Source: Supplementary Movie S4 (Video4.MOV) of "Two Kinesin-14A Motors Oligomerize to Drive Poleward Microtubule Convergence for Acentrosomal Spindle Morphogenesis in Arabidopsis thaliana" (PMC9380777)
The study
Plant cells build spindles without centrosomes. The authors film microtubules and the motors ATK1 and ATK5 in dividing Arabidopsis root cells, with and without hyperosmotic stress, to study how spindle poles are organised.

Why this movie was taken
It is the hyperosmotic counterpart of an untreated control movie (S3). Living root meristematic cells of a control plant (no motor fusion) express mCherry-TUB6, a beta-tubulin that marks microtubules, from the ATML1 promoter. Seedlings were exposed to 0.3 M sorbitol, for live imaging through an agar block containing it. Confocal microscopy, 40x water objective. One greyscale panel; brighter means more tubulin signal. Several cells are in view, and more than one may be dividing. There are 482 frames; no clock is visible in the frames checked, and the frame interval and the length of the scale bar are not stated for the movie.

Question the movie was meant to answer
How are microtubule arrays organised over time in cells dividing under hyperosmotic conditions, and does division proceed?

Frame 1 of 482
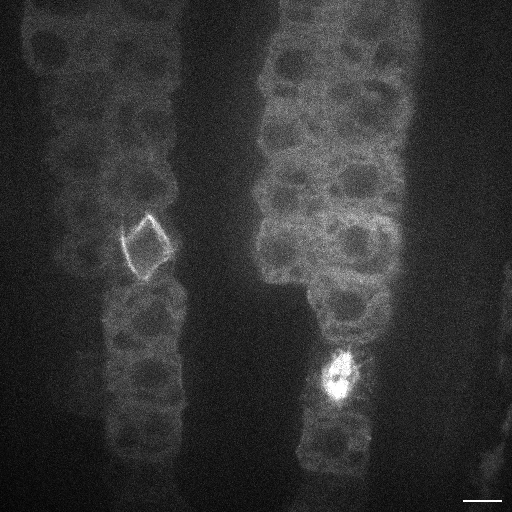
These are living root meristem cells stacked in files, building spindles without centrosomes. In plant cells generally, microtubules nucleate around the nucleus and on other microtubules, and motors such as the minus-end-directed Kinesin-14s help gather them into poles. The spindle aligns and separates the chromosomes, then a phragmoplast builds the new wall. Sorbitol draws water out, lowering turgor and probably crowding the cytoplasm; the movie tests whether these arrays still form, stay organised and succeed one another.

Most cells are in interphase: mCherry-TUB6 is largely diffuse in their cytoplasm and excluded from nuclei and vacuoles, which remain dark. Two cells are apparently dividing. In one, tubulin is concentrated in a compact bipolar spindle lying roughly along the file, with short fibres fraying from its edges and small dark gaps near the middle, where chromosomes probably sit. That fits late prometaphase or metaphase, though the unlabelled chromosomes leave the stage uncertain.

The other cell, in the neighbouring file, has bundled its microtubules into a diamond around a dim interior. This is probably a perinuclear prophase array with its corners along the file marking future poles, but a stress-induced bundled array is also possible. What it becomes should distinguish them.

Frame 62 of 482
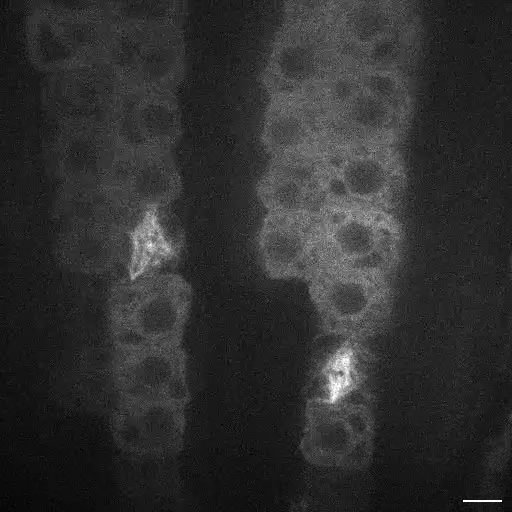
The cell with the diamond array has entered prometaphase: its bundles no longer just outline the nucleus, and microtubules now occupy the space they enclosed. This settles the earlier doubt in favour of a prophase array. Tubulin signal inside the diamond climbs from about frame 7, and fibres cross it by frame 21, so the nuclear envelope has probably broken down, letting tubulin in and microtubules reach the chromosomes. The two corners along the file persist as poles, but one of the diamond's sideways corners, already present at frame 1, is drawn out by about frame 21 into a third point that remains at frame 62, while the corner opposite flattens. Fibre ends are therefore not yet gathered into two poles. Slow or incomplete focusing under sorbitol is possible, though plant prometaphase spindles can be irregular anyway.

The other spindle stays bipolar, with a dark gap across its middle that is probably aligned chromosomes. It shows no anaphase, consistent with metaphase. It becomes more ragged and dimmer, losing more brightness than interphase cells, whose signal falls only about 10%; bleaching alone therefore does not explain it, leaving microtubule loss or a focus shift.

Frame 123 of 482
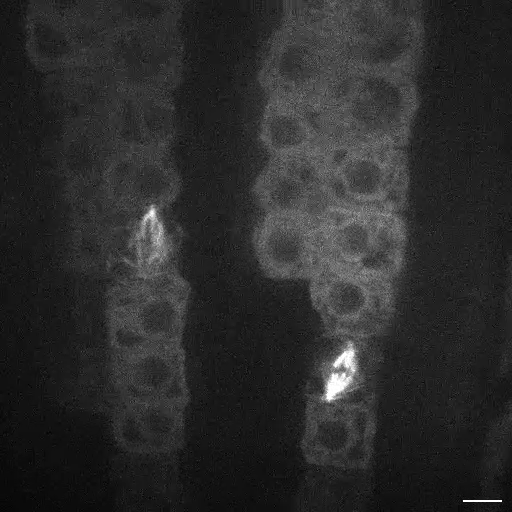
Both cells stay in their stages under sorbitol: neither divides. In the prometaphase cell, the third, sideways point persists to about frame 107 and is gone by about frame 115, leaving a narrower array aligned with the file. Losing it is what sorting fibres onto one axis would look like, probably by minus-end motors such as Kinesin-14s with crosslinkers. Its fibres then converge on one sharp pole, while the opposite end, sharp until about frame 90, is broad and frayed, with wisps reaching into the cytoplasm. That end begins to blur around frames 90–93, just as the older spindle abruptly sharpens, so a change of focal plane has probably moved its second pole partly out of view; real loosening of the pole cannot be excluded.

The other spindle brightens in the same few frames, and thick bundles now flank a clear dark gap across its middle, probably kinetochore fibres meeting aligned chromosomes. Opposite changes in two separate files at once point to focus rather than new polymer, and the recovery argues against lasting microtubule loss as the cause of the earlier dimming. The two halves do not separate, so it probably remains in metaphase.

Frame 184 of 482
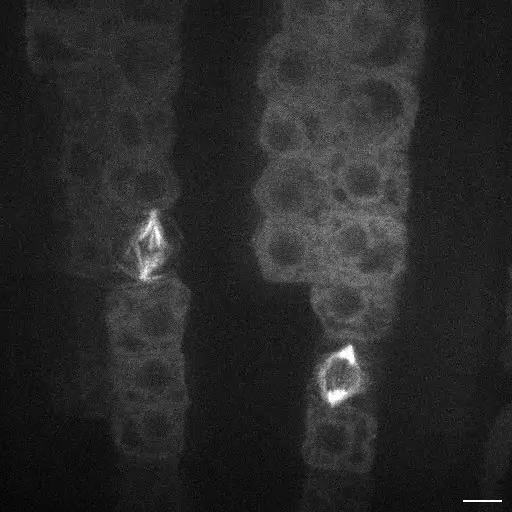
The older spindle enters anaphase, so sorbitol has not blocked chromosome separation in this cell. It holds its metaphase form to about frame 153; then its two halves draw apart and by frame 174 form bright caps at the poles. The caps are smaller still by frame 184, while the distance between poles hardly changes. That fits anaphase A: kinetochore fibres shorten and probably carry the unlabelled sister chromatids poleward, with little spindle elongation so far. Fainter lengthwise microtubules span the space between, and others bow outward around it, probably interzonal fibres from which a phragmoplast could be built.

The prometaphase cell gathers its frayed end into a second pole by about frames 153–164, giving a bipolar spindle around a dim interior. Pole focusing is therefore achieved under sorbitol, consistent with motor-driven gathering, although a spindle tilting into the focal plane could contribute. Some fibres still splay from the newer pole at frame 184, and no anaphase is visible.

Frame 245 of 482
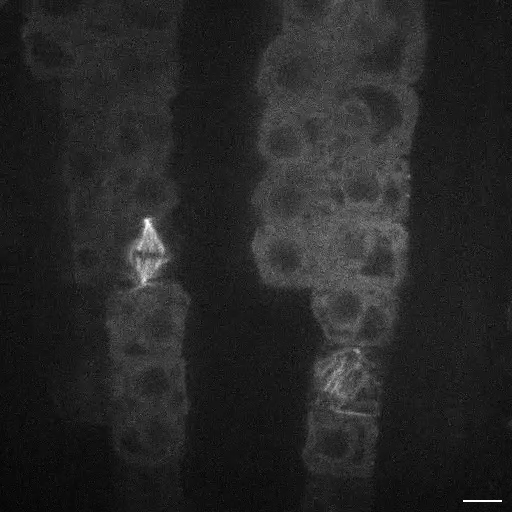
The younger spindle reaches metaphase under sorbitol. Its irregular interior resolves by about frames 225–235 into a narrow dark band across the middle, sharpest at frame 245, where the unlabelled chromosomes are probably aligned. Fibres splaying from the newer pole are drawn in, leaving two nearly symmetrical half-spindles with focused ends. This fits kinetochore fibres balancing across the plate while motors and crosslinkers bundle their minus ends. The halves have not separated.

The anaphase cell dismantles its polar caps between about frames 184 and 215, as expected if kinetochore fibres finish shortening. Bundles first persist along the spindle's flanks; by frames 225–245 many finer, oblique microtubules fill the space between the former poles. They are probably interzonal fibres forming an early phragmoplast, but whether their disorder reflects stress or a tilted view is unclear. From about frame 200 a transverse bundle extends along one end wall from the shrinking pole; it still meets the pole at frame 224 and stands apart by frame 245, so it probably derives from polar microtubules.

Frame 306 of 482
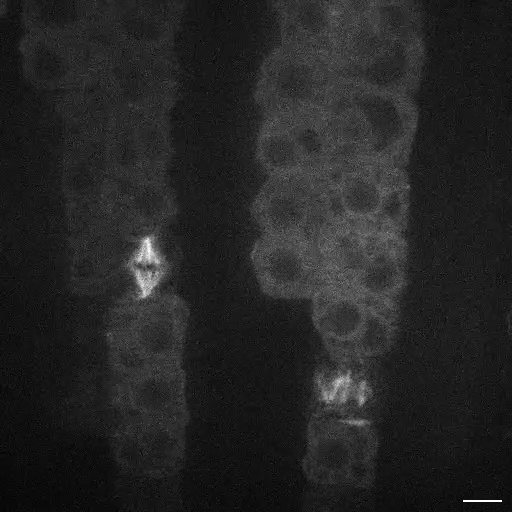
The anaphase cell condenses its loose interzonal microtubules into an early phragmoplast, so under sorbitol this cell moves from chromosome separation toward wall building. From about frame 252 the fine oblique fibres gather into fewer, thicker bundles and the array draws in along the file, losing at least a quarter of its length by about frame 300; by frame 306 it is a row of short, mostly lengthwise bundles spanning much of the cell's width. Crosslinking of overlapping fibres and loss of their outer ends probably drive this, as in other plant phragmoplasts. No distinct midline gap is resolved, and the unlabelled cell plate cannot be seen.

The transverse bundle near the end wall shortens and thickens but persists, which makes a transient polar remnant less likely; it could be a stabilised bundle, perhaps stress-induced.

The younger spindle stays in metaphase: its focused poles and dark midzone remain, while it shortens by roughly a tenth or slightly more. Its chromosomes have probably not been released to separate.

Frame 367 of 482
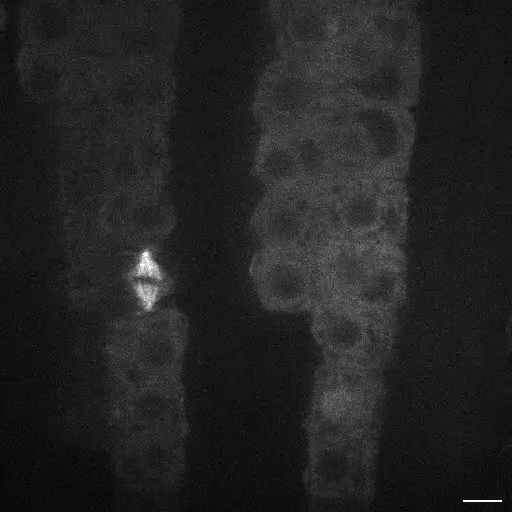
The cell building the phragmoplast packs its microtubules more tightly, then moves out of the focal plane. Its lengthwise bundles gather into a more even, compact barrel across much of the cell's width by about frame 357, consistent with continued crosslinking in an early phragmoplast. Between frames 361 and 362 the barrel and the transverse bundle near the end wall both fade at a single step, leaving only a faint haze by frame 367. The next cell along the file also changes in that step, while the younger spindle in the other file does not. Tissue movement that carried this stretch of the file through the focal plane therefore explains the loss better than depolymerisation. In other Arabidopsis phragmoplasts microtubules disassemble at the centre while new ones assemble at the expanding edge (PMC11074315), which would be gradual and leave bright flanks. Whether this phragmoplast has started to expand cannot be judged while it is out of view.

The younger spindle stays in metaphase, with its length nearly constant and its midzone now a straight dark band. Its chromosomes are probably well aligned but still joined. Since the older spindle also waited long before anaphase, this alone does not show arrest.

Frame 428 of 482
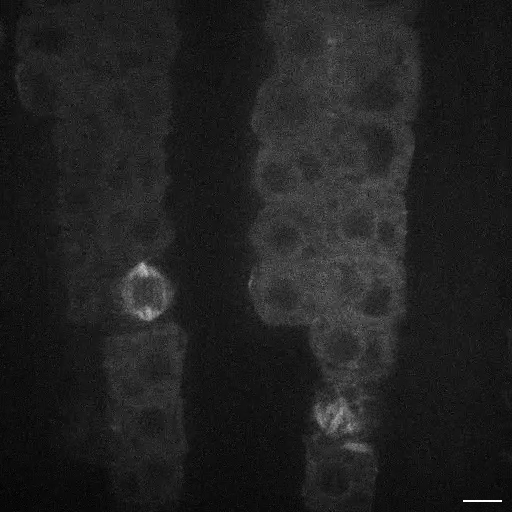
The younger spindle enters anaphase, so its long metaphase under sorbitol was a wait, not an arrest. Its midzone starts widening by about frame 397, and by frame 428 it is more than three times as wide and the half-spindles have shortened to small polar caps, while the poles stay almost the same distance apart. As in the older cell, this fits anaphase A: kinetochore fibres shorten, probably drawing the unlabelled chromatids poleward. Remaining microtubules bow outward around a dim interior, probably as peripheral interzonal fibres.

The other cell's phragmoplast comes back into the focal plane, so its microtubules had not collapsed. A small patch appears at frame 377, bundles by 387, and a tangle of oblique bundles by 397. The transverse bundle returns near the same end wall over the same frames, as expected if one plane is sweeping back through the whole cell. By frame 428 the visible bundles are again mostly lengthwise but sit toward one side, so this is probably a different section of the array and its shape cannot be compared directly with frame 357. Completed cytokinesis remains unshown.

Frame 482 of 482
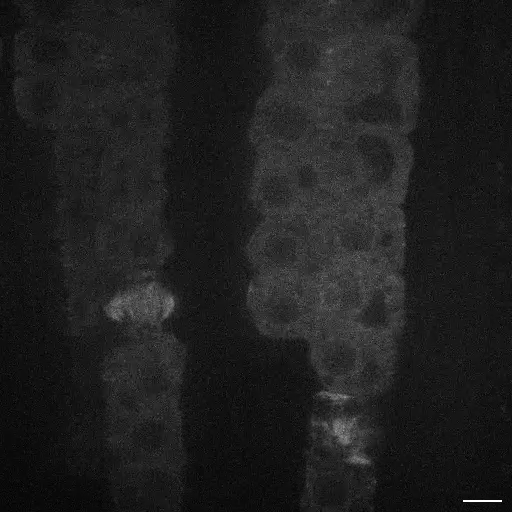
The younger cell passes quickly from anaphase to an early phragmoplast, so both dividing cells reach the wall-building stage under sorbitol. Its polar caps shrink by frame 446 as the flanking bundles thicken; by frame 455 lengthwise microtubules fill the formerly dim interior. By frame 464 the array has shortened along the file and broadened across it, leaving only faint signal near the former poles. Probably polar microtubules depolymerise while new, crosslinked ones assemble between the separating chromatids. From small polar caps to a compact array takes about 35 frames, against over 100 in the older cell, so that cell's slow, oblique arrangement is not a uniform response to sorbitol.

The older cell keeps a patchy phragmoplast, increasingly concentrated in a central clump. A second transverse bundle appears near its opposite end wall from about frame 438 and brightens. Paired bundles could be microtubules beyond the daughter nuclei, or stress-induced tubulin polymers. Neither array clears from its centre, although the younger one is brighter at its flanks, so completed cytokinesis remains unshown.

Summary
These root cells build spindles without centrosomes: microtubules assemble around the nucleus and chromosomes, are gathered into poles (probably with help from motors such as Kinesin-14s), and are then reorganised into a phragmoplast. Under sorbitol, mCherry-TUB6 shows two cells following this sequence.

The younger cell opens with a diamond-shaped prophase array. Fibres cross its interior by about frame 21, and one sideways corner lasts as a third point until about frame 107. It shows two poles by frames 153–164, reaches metaphase by frames 225–235 and begins anaphase around frame 397. Its half-spindles shrink toward the poles with little spindle elongation, and an early phragmoplast forms by frame 464.

The older cell already has a bipolar spindle at frame 1 and separates its half-spindles between frames 153 and 174. It fills the space between with oblique microtubules by frame 245 and condenses them into an early phragmoplast by frame 306. This array fades in a single step at frames 361–362 and returns by frame 397, because the tissue moved through the focal plane, and it stays patchy to the end.

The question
The movie answers this partly. Microtubules remain able to form bipolar spindles and phragmoplast-like arrays under sorbitol, and both cells pass from metaphase into anaphase: frames 153–184 in the older cell, 397–428 in the younger. Early phragmoplasts follow by frames 292–306 and 455–464. Division therefore proceeds at least to the start of wall building.

The arrays do differ from the single dividing cell in control movie S3. There the metaphase spindle is a barrel with broad ends, roughly three-quarters as wide near the poles as at the equator; both sorbitol spindles taper to points, less than half as wide near the poles. Completed cytokinesis is not shown: neither array clears from its centre, whereas the control phragmoplast becomes two bright edges about 50 frames after it forms. Frame intervals are unstated, so speeds cannot be compared directly.

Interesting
First, spindle poles are sharply converged under sorbitol and broad in the control. Stress may strengthen poleward gathering of microtubules by Kinesin-14 motors, or draw in the spindle as the cell shrinks. I am confident of the difference between these cells, not of its cause. Tagged ATK1 and ATK5, mutants lacking them, and sorbitol added during metaphase would test it.

Second, the poles hardly move apart during anaphase under sorbitol (under about 5% in each cell), while the control array lengthens by roughly a quarter before it condenses into a phragmoplast. Spindle elongation may be limited by the stress or by a smaller cell. The younger cell also spends about six times as many frames from envelope breakdown to anaphase as from anaphase to a compact phragmoplast, against about two to three times in the control, which hints at a prolonged wait before anaphase. Confidence is low to moderate, with so few cells and no chromosome label. Timing many cells with chromosome markers at a known interval would test it.

Third, the older cell has a transverse bundle that extends from its shrinking pole along one end wall from about frame 200, and a second near the opposite end from about frame 438. These could be microtubules beyond the daughter nuclei or stress-induced tubulin polymers. I am confident that they exist, not of what they are. Nuclear and plasma-membrane markers, sorbitol washout and a microtubule plus-end marker would help.

